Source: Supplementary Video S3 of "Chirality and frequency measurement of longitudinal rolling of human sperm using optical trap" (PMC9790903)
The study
The authors hold single live human sperm from patients seeking in vitro fertilization in a focused 1064 nm laser trap, film them from below, and work out tail orientation along the optical axis and the direction and frequency of head rolling.

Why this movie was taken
It shows one morphologically abnormal sperm, recorded in an earlier study, for comparison with normal cells in the trap. Single grey panel of transmitted light, no fluorescent marker. Brightness depends on focus: in a bead calibration, an object 1–4 µm farther from the objective than the focal plane has a brighter centre, and one 1–4 µm closer has a darker centre. The study's other videos were taken at 90 or 200 frames per second; the rate, scale, donor and trap height for this one are not stated.

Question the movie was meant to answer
At which part of the cell is this abnormal sperm held, and how do its image and motion compare with those of normal trapped sperm?

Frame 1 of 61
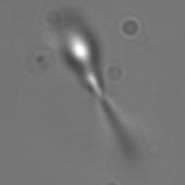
A single living human sperm is held in a laser trap. Its head carries condensed DNA and refracts light strongly. Behind it, the neck anchors the flagellum to the head, and the midpiece wraps the axoneme in mitochondria before the long principal piece begins. In motile sperm, dynein motors burn ATP to slide the axonemal microtubules, sending bends down the tail; when the beat is three-dimensional, its torque makes the head roll about the long axis. A trap stops the cell from swimming away while leaving this motor free to act, so rolling and tail tilt can be read from one position. Here the test is where an abnormal cell is gripped and whether it still rolls.

The cell lies obliquely in depth. Its head and the segment just behind have bright centres, so they lie farther from the objective, while the tail beyond is dark and fades, so it slopes toward the objective. The flagellum crosses focus between them, probably within the midpiece. If the trap sits near the focal plane, the cell is held there rather than by its head, but trap height is not given. The nature of the defect is not clear: the bulky head outline is partly defocus. One frame cannot show beating or rolling.

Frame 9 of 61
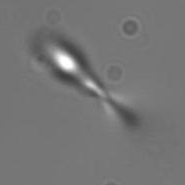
The whole sperm swivels around its grip instead of just rolling its head about its long axis: the head sweeps through nearly a full clockwise turn in eight frames, by about 30–60° per frame. Clockwise assumes that the cell turns less than half a circle between frames. Such sustained one-way turning is not Brownian tumbling. The flagellum is probably driving it: dynein-powered bends push off the trap axis and produce a torque. In other work, motile human sperm pinned in a trap also turn, in either direction (PMC3926395). Optical torque on an asymmetric cell is an alternative.

The point that moves least lies in the bright segment just behind the head, probably the neck or anterior midpiece, so the trap most likely holds the cell there. This refines the first note, as the focus crossing itself circles this point. The head stays farther from the objective and the proximal tail nearer throughout, so the cell traces a cone. Its tilt varies: midway the tail shortens to a dark spot, pointing steeply along the optical axis, before extending obliquely again. A curve between head and tail suggests active bending or a bent neck. True rolling remains unresolved.

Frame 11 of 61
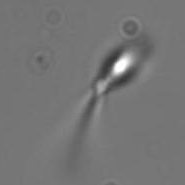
The sperm keeps swivelling clockwise around its neck, but unevenly: the head turns only about 20° in the first step and about 70° in the next. The slow step comes as the cell stretches out long and straight. A change in flagellar drive could cause this, but so could drag on the extended tail, or a cone whose axis is tilted, since a tilted cone looks slowest where the cell appears longest. The near-stationary point stays at the rear of the bright segment behind the head, which supports a grip at the neck or anterior midpiece.

The head and flagellum do not turn as one rigid rod. Nearly in line at first, they end with a bend of about 20–25° at the neck, the tail trailing the head. Dynein-driven bending could produce this, but so could viscous drag on a flexible tail while optical torque turns the head. The tail now shows a longer dark length, so it probably lies less steeply, though still nearer the objective. The neck changes from a slender streak to a broad patch, perhaps an asymmetric neck or retained cytoplasm rolling into view; focus or bending could do the same.

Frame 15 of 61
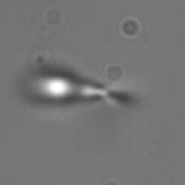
The sperm carries on swivelling clockwise about its neck, still unevenly. The head sweeps roughly 230° in four frames, with one step near 90° and the last two nearer 45°. The bright segment behind the head stays close to the pivot while the focus crossing circles it, so a grip at the neck or anterior midpiece still fits best.

The tail swings far more in depth than the head. It curves, collapses to a dark spot beside the neck, then re-emerges short and oblique, while the projected head-to-neck distance changes by only about a fifth. The cell is therefore bending behind the head, and the earlier picture of the whole cell tracing a cone needs correcting: the tail follows a different path. The head itself dims and rounds when the tail is steepest, so the front pitches a little too.

The tail steepened similarly about one turn earlier, with the head pointing much the same way, which hints that tilt is tied to rotation. Rolling of a fixed bent neck could do this, as could dynein-driven bending. The head patch also rounds and lengthens, consistent with a flattened head rolling, but tilt or defocus could explain it.

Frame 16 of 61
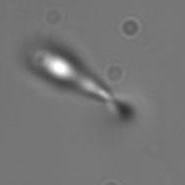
The sperm turns more slowly here: its head swings clockwise about the grip by only some 25°, compared with roughly 45–90° per frame just before. An uneven flagellar drive could explain this, since constant optical torque on an unchanging shape should turn it evenly; but the front of the cell is also stretched long in projection, where a cone about a tilted axis would look slow even at a constant rate. The head and proximal tail now turn by nearly the same angle and keep a bend of only about 10° between them, so the neck shows little extra sideways bending in this step. The cell's axes in the two frames cross near the rear of the bright segment, which again favours a grip at the neck or anterior midpiece over the head.

The dark tail shortens and gathers into a denser spot, so it probably tilts more steeply toward the objective, while the focus crossing lies farther behind the head. This steepening comes less than a full turn after the last, which weakens the simple once-per-turn link. Dynein-driven bending in depth could cause it, as could rolling of a bent cell.

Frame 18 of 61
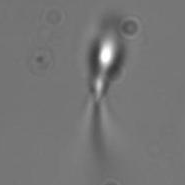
The tail swings out of its steep pose while the sperm keeps turning clockwise, and most of this tail motion comes when the head turns least. The head sweeps about 50°, then only about 20°. During the slower step the tail changes from a compact dark spot to a long, fading streak, so it now slopes more gently toward the objective. A rigid cell merely swivelling would not do this, which supports bending behind the head, probably driven by axonemal dynein. The tail's far part curves away from the direction of rotation, as viscous drag or an active bend would produce.

The focus crossing first moves away from the head, then jumps back toward it, so it marks depth rather than a fixed part of the cell. The rear of the bright segment stays closest to the pivot, still favouring a neck or anterior midpiece grip. The head patch also narrows and its outline becomes lopsided, which hints that a flattened or asymmetric head is rolling, though tilt could contribute.

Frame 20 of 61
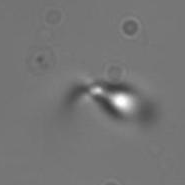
The sperm speeds up again as its flagellum bends sharply: the head swings clockwise by about 40°, then about 60°. In the first step the tail stays long and only mildly curved, its proximal part lagging the head. In the second, the proximal tail catches up while the part beyond still trails, forming a hook of roughly 60–70° that fades sooner, so it probably dips more steeply toward the objective. Passive drag on a flexible tail could curve it this way, but so abrupt a hook suggests an added dynein-driven bend. The shorter reach could also lower drag and quicken the turn, although the earlier slow turn with a steep tail argues against drag alone.

The head axes at all three moments cross within the bright segment behind the head, which strengthens the case for a grip at the neck or anterior midpiece. The head's bright centre changes from narrow to rounded, compatible with a flattened head rolling, but the neck segment shortens too, so tilt remains an alternative.

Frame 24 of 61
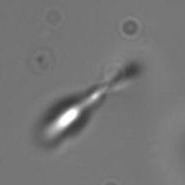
The sperm tips steeply along the optical axis while still swivelling clockwise, then swings flatter as its rotation slows. The head turns about 115° in four frames, in steps of roughly 30°, 50°, 25° and 10°. Through the middle of this turn the head image dims and broadens as the tail collapses to a dark spot beside the neck, so the head probably moves farther from the objective while the proximal tail points steeply toward it. This corrects the earlier view that tilt belongs mainly to the tail: here the whole cell pitches.

By the end the hook has gone. Tail and head lie within about 10–15° of one line, and the head's bright centre is narrow and elongated, compatible with a flattened head rolled edge-on, though better focus could also sharpen it. Dynein-driven bending could tip the cell against the trap; optical alignment torque is an alternative. The neck segment again moves least, supporting a grip there, not at the head.

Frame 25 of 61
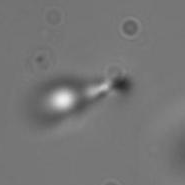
The sperm's flagellum steepens again while the cell swivels on clockwise, this time without the front of the cell visibly shortening. The tapering tail gathers into a compact dark spot just behind the neck, so its proximal part probably points sharply toward the objective, yet the projected distance from head to neck hardly changes. Bending behind the neck, probably dynein-driven, explains this better than the whole-cell pitch described last time. The tail was just as compact on both earlier turns when the head pointed this way, so tail tilt does seem linked to swivel angle; the long, flatter pose of the previous frame was the exception. A bent cell rolling as it swivels would make such a link, as would a beat keeping time with the turning.

The head turns about 20–25°, quicker than in the previous step, and its axes before and after cross near the rear of the bright segment, still favouring a grip at the neck or anterior midpiece. Its narrow bright centre becomes rounder and dimmer, lying off-centre in a broad halo. A flattened or asymmetric head rolling from edge-on could do this, but extra distance from the focal plane could too, so rolling remains unproven.

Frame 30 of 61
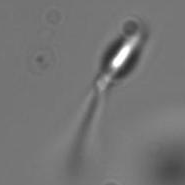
The sperm nearly stalls while its tail stretches out, then swings clockwise in a burst and ends lying much flatter. Its head turns about 140° in five frames: roughly 25°, then only 10° twice, then 60° and 35°. The long tail could add drag during the stall, but the cell is still turning quickly at the end with its tail longest, so drag alone does not explain it. Flagellar drive may change; a cone about a tilted axis would also look slow while the cell lies long in projection. During the stall the far tail goes from nearly straight to curving slightly toward the direction of turning, then slightly away from it, although the head turns equally slowly throughout. Drag alone would hardly reverse that curve, which favours dynein-driven bending; by the end the tail trails by about 15–20°.

The head finishes narrow and sharp-edged, compatible with an edge-on flattened head or better focus; the dark disc at its tip is a fixed spot outside the cell. The neck again becomes a broad, angular patch, strengthening the case for an asymmetric neck or retained cytoplasm.

The head axes cross within the bright segment, sometimes nearer its front, so the cell may slide slightly in the neck or anterior midpiece grip.

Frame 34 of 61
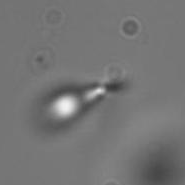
The sperm seesaws steeply about its grip while swivelling on clockwise, without another stall. The head turns roughly 210° in four frames, at about 45°, 70°, 45° and 55°, so fast turning does not require the long, flat tail seen before it.

At first the tail shrinks to a short taper and the head's narrow bright centre becomes round and dim. At the steepest point the head is dimmest and closest to the pivot, and the tail is only a dark arc around the neck. Head and tail therefore pitch together, the head farther from the objective, before the cell begins to flatten. Defocus alone could round the head, so this is weak evidence for rolling.

The proximal tail lags the head line by up to about 35°, then leads by 15–20°. Simple drag would not make it lead, so dynein-driven bending is likely, though a bend seen in projection could contribute. A dark, defocused body, probably another cell nearer the objective, moves about beside the sperm. The grip withstands it so far: the pivot stays within or just behind the bright neck segment, shifting along it, so slight sliding in a neck or anterior midpiece grip remains possible.

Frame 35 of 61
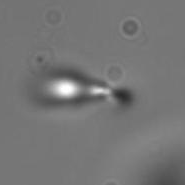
The sperm slows while its tail keeps leading: the head swings clockwise by only about 25–30°, roughly half the previous step. The proximal tail turns by nearly the same angle, staying about 20° ahead of the head line. Drag on a passive tail would hold it back, so either a dynein-driven bend or a bent neck probably sets this angle. A neck bend could also account for the earlier lag if the cell rolls and carries the bend to the other side, but this single step cannot show that.

The front of the cell continues to flatten, with the head's bright centre narrower, longer and brighter and the head-to-neck distance slightly greater. The tail instead gathers into a rounder, darker spot, so its proximal part probably steepens toward the objective. This opposite change again points to bending behind the neck rather than the whole-cell pitch just seen. The head's narrowing fits a flattened head rolling edge-on, or simply lying nearer focus. The head axes cross within the bright segment, still favouring a grip at the neck or anterior midpiece.

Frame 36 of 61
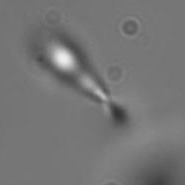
The sperm speeds up again, and its front stretches out while the tail stays steep. The head swings clockwise by about 40°, against 25–30° in the step before, but the proximal tail turns only about 30°, so its lead shrinks to roughly 5° and the cell looks nearly straight. Drag on a flexible tail could erase the lead, as could dynein-driven bending or rolling of a bent neck.

The projected distance from head to focus crossing grows by about a third, so the front probably lies flatter, although slight sliding headward through the trap could contribute. The tail remains a short, dark taper, which again suggests bending behind the neck.

The bright segment separates into a broad front patch and a narrow rear streak, compatible with an asymmetric neck or retained cytoplasm. The head's bright centre is a little broader and dimmer. Flattening alone should not broaden it, so this modestly favours rolling, but defocus could do the same. Head axes still cross within the bright segment, consistent with a grip at the neck or anterior midpiece.

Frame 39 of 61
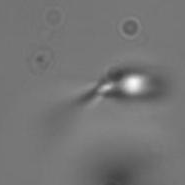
The sperm's flagellum flicks behind it during another fast clockwise swivel. The head turns about 130° in three frames, roughly 30°, 60° and 45°. The tail first stays steep and nearly in line with the head, then appears as a dark arc trailing the head line by some 75°. In the last step it sweeps about twice as far as the head and stretches into a long, trailing streak, its lag cut to about 20°. Drag alone would hardly let it catch up so fast, so a dynein-driven bend is likely, although a steep tail exaggerates small bends in projection.

The head dims midway, with its bright patch wider across the cell than along it, then sharpens and rounds. A pitching head would foreshorten this way, while a flattened head rolling face-on remains possible.

The head axes cross in mid-segment at first but at the rear of the shortened bright segment by the end. The focus crossing has therefore shifted headward while the neck or anterior midpiece grip holds.

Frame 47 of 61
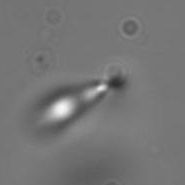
The sperm is knocked off its usual pivot and recaptured while it makes nearly one and a half clockwise turns in eight frames. The turning averages about 65° per frame, faster than in most earlier stretches, with no stall and only a slower 40° step at the end.

A dark, defocused body, probably another cell nearer the objective, passes close beside it. The neck then moves away from its usual place by up to about three quarters of the head-to-neck distance, and for two frames the rear of the head lies near the usual pivot instead. By the end the neck is back, while fixed debris has not moved, so the stage did not shift. The neighbour's flow, contact or competition for the laser probably disturbed the cell, and the trap drew it back. That return to the same place supports a neck or anterior midpiece grip, but shows that it is not rigid.

The cell first pitches steeply: its head becomes dim and broad while the tail contracts to a dark spot. It then flattens, and the proximal tail lags the head line while its far part, partly merged with the dark body, appears to curve toward the turning. The lag shrinks, and the tail ends leading by about 15°, again short and dark. Active bending or rolling of a bent neck could set this angle; rolling remains unproven.

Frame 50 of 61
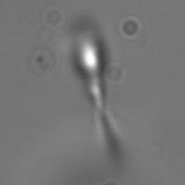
The sperm, back at its usual pivot, regains speed as its flagellum swings out of the steep pose: the head turns clockwise by about 20°, 35° and then 50°. The tail goes from a compact dark spot to a long, tapering streak, so it now slopes more gently toward the objective. A longer tail should add drag, so stronger flagellar drive may explain the quickening. The cell has often turned slowly in this part of the circle on earlier turns, however, so a tilted cone or optical torque that varies with direction could also pace it.

Tail and front first tilt in opposite senses. As the tail extends, the head rounds, dims and draws slightly closer to the grip, which supports bending behind the neck, probably dynein-driven. The front then lengthens too, leaving the cell nearly flat. The proximal tail passes from a slight lead to a lag of about 10°; drag rising with speed could do this, as could active bending.

The head's bright centre ends narrow and the neck slender, compatible with an edge-on roll or nearer focus. The head axes again cross within the bright segment, favouring a neck or anterior midpiece grip.

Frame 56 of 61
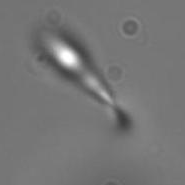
The sperm makes nearly another full clockwise turn about its grip, fastest while pitched steeply and slowest once its front flattens. Head steps run about 55°, 65°, 95°, 50°, 35° and 25°. The burst comes as the head dims and rounds and the tail, at first still long and trailing, shrinks to a dark spot; less drag from a steep cell may contribute, but steepness also exaggerates projected angles, so a steady cone about a tilted axis could produce much of this pattern.

The proximal tail first lags the head line by 20–30°, then whips into line and swings ahead, ending about 10–15° in the lead, short and dark. This lag-to-lead switch during a steep pitch, followed by slowing, resembles earlier episodes and comes with the head pointing in the same directions, hinting at a cycle locked to the swivel. Dynein-driven bending could produce it, as could rolling of a bent neck; drag alone would not make the tail lead.

The head, again bright and elongated, ends as far from the pivot as in the longest earlier poses, so the front lies flatter or has slid headward. The pivot remains within the bright segment, still favouring a neck or anterior midpiece grip; rolling remains unproven.

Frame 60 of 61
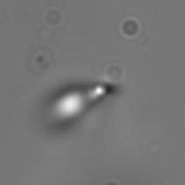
The sperm repeats its whip-like cycle within less than another clockwise turn. The head sweeps about 290°, in steps of roughly 60°, 30°, 110° and 85°. The proximal tail drops from leading the head line by about 10–15° to lagging by some 50°, then swings faster than the head and leads again by about 15°. The lag comes with the head on one side of its circle and the lead with it on the other, as on earlier turns, so the tail is displaced toward one fixed side of the chamber. That argues for a bend locked to the swivel: a bent cell rolling as it swivels, rotation about a tilted axis, a beat in step with the turning, or a steady flow. Drag from turning alone would not bring the tail ahead. The cell is still turning fast as the tail takes the lead.

Head-to-neck distance falls sharply as the head dims and broadens, so the cell pitches steeply; the head then brightens and elongates slightly. The neck shrinks to a bright spot that barely moves while head and tail swing around it, good evidence for a grip at the neck or anterior midpiece, not the head. Swivelling is clear, but rolling remains unproven.

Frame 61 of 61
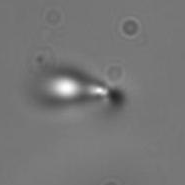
The sperm brakes as its front flattens, after the tail has come to lead. Its head swings only about 30° clockwise, against roughly 85° in the step before. Slow steps have often come with the head pointing this way, so the braking fits a rate that depends on direction, whether through a tilted cone seen in projection or a change in torque.

The head's bright centre brightens and narrows and the neck draws out from a spot to a streak, as expected of a cell pitching back toward the focal plane. The proximal tail stays dark and about 15–20° ahead of the head line, curving slightly toward the turning. Drag would curve it backward, so dynein-driven bending or a bent neck is more likely.

The neck's brightest point hardly moves, so the cell is most likely held at the neck or anterior midpiece. The whole movie shows one-way swivelling with bending and pitch, and one brief displacement from the pivot, not clear head rolling about the long axis; no normal cell appears for direct comparison.

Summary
A human sperm swims by dynein-driven bending of its flagellum. A laser trap stops it swimming away but leaves it free to turn. This cell swivels clockwise in the image throughout, making nearly eight turns over frames 1–61, about 47° per frame on average; the frame rate is not given, so the frequency is unknown, and the direction assumes less than half a turn between frames. It pivots just behind the head, with the head mostly farther from the objective and the tail nearer.

The turning is uneven, from about 10° per frame in the stall within frames 25–30 to about 110° within frames 56–60. The tail changes from a long oblique streak (frames 1, 18, 30) to a dark spot pointing steeply toward the objective (frames 47, 61). Sometimes the whole cell pitches (frames 20–24, 30–34); at others the tail steepens alone (frames 25, 35), so the cell bends behind the neck. The tail lags or leads the head according to which way the head points. In frames 41–46 the cell leaves its usual pivot as a dark body passes, then returns. Active beating probably drives the turning, but optical torque and a bent neck remain possible.

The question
The movie answers this partly. The grip most likely lies at the neck or anterior midpiece, not the head: outside frames 41–46 the head axes cross close to one point in the bright segment, while the head circles it (frames 1, 18, 30, 47, 61). The trap itself is invisible, and in frames 43–44 the rear of the head briefly lies near that point instead.

The image is oblique, with a bright-centred head and a darker tail. The motion is a swivel of the whole cell with pitch and bending; rolling about the long axis is not established. In the study's other videos, presumably of normal cells, the head itself stays in place, mostly dark-centred with a bright rim, and in three of the four its outline turns and changes width there. Earlier trapping work also describes the head as pinned, with rotation in either direction (PMC3926395). So this cell differs in grip and in motion, though focal height may differ too. Free human sperm roll counterclockwise seen from head to tail (PMC10729817), which would look clockwise from the tail side as here, if the image is not mirrored. The defect is unidentified.

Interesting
1. The tail lags with the head on one side of its circle and leads on the other (frames 30–34, 50–56, 56–60), and the projected turning tends to be fastest where the cell is foreshortened, especially late on. A bent cell rolling as it swivels, or coning about a tilted axis, could do both, as could a beat in step with the turning, steady flow or direction-dependent optical torque. The link for the tail is fairly certain, that for speed moderate, the cause unknown. Filming at several focal planes, then stopping dynein, turning the laser polarisation and reversing any flow, would separate these.

2. The neck leaves its usual place by up to about three quarters of the head-to-neck distance in frames 41–46 while fixed debris stays still, then returns. A neighbouring cell probably disturbed it by flow, contact or competition for the trap, and the laser drew it back. The displacement is certain, its cause only likely. A wider field, with the laser spot recorded, would test this.

3. The neck is a broad, angular patch, with a narrow head, at similar head directions on several turns (frames 11, 30), and a slender streak at others (frame 18). It could carry retained cytoplasm or an asymmetric attachment that shows the same face as it comes round. Confidence is low, because defocus could mimic it. Focal stacks, membrane and mitochondrial dyes, and electron microscopy of the recovered cell would test this.

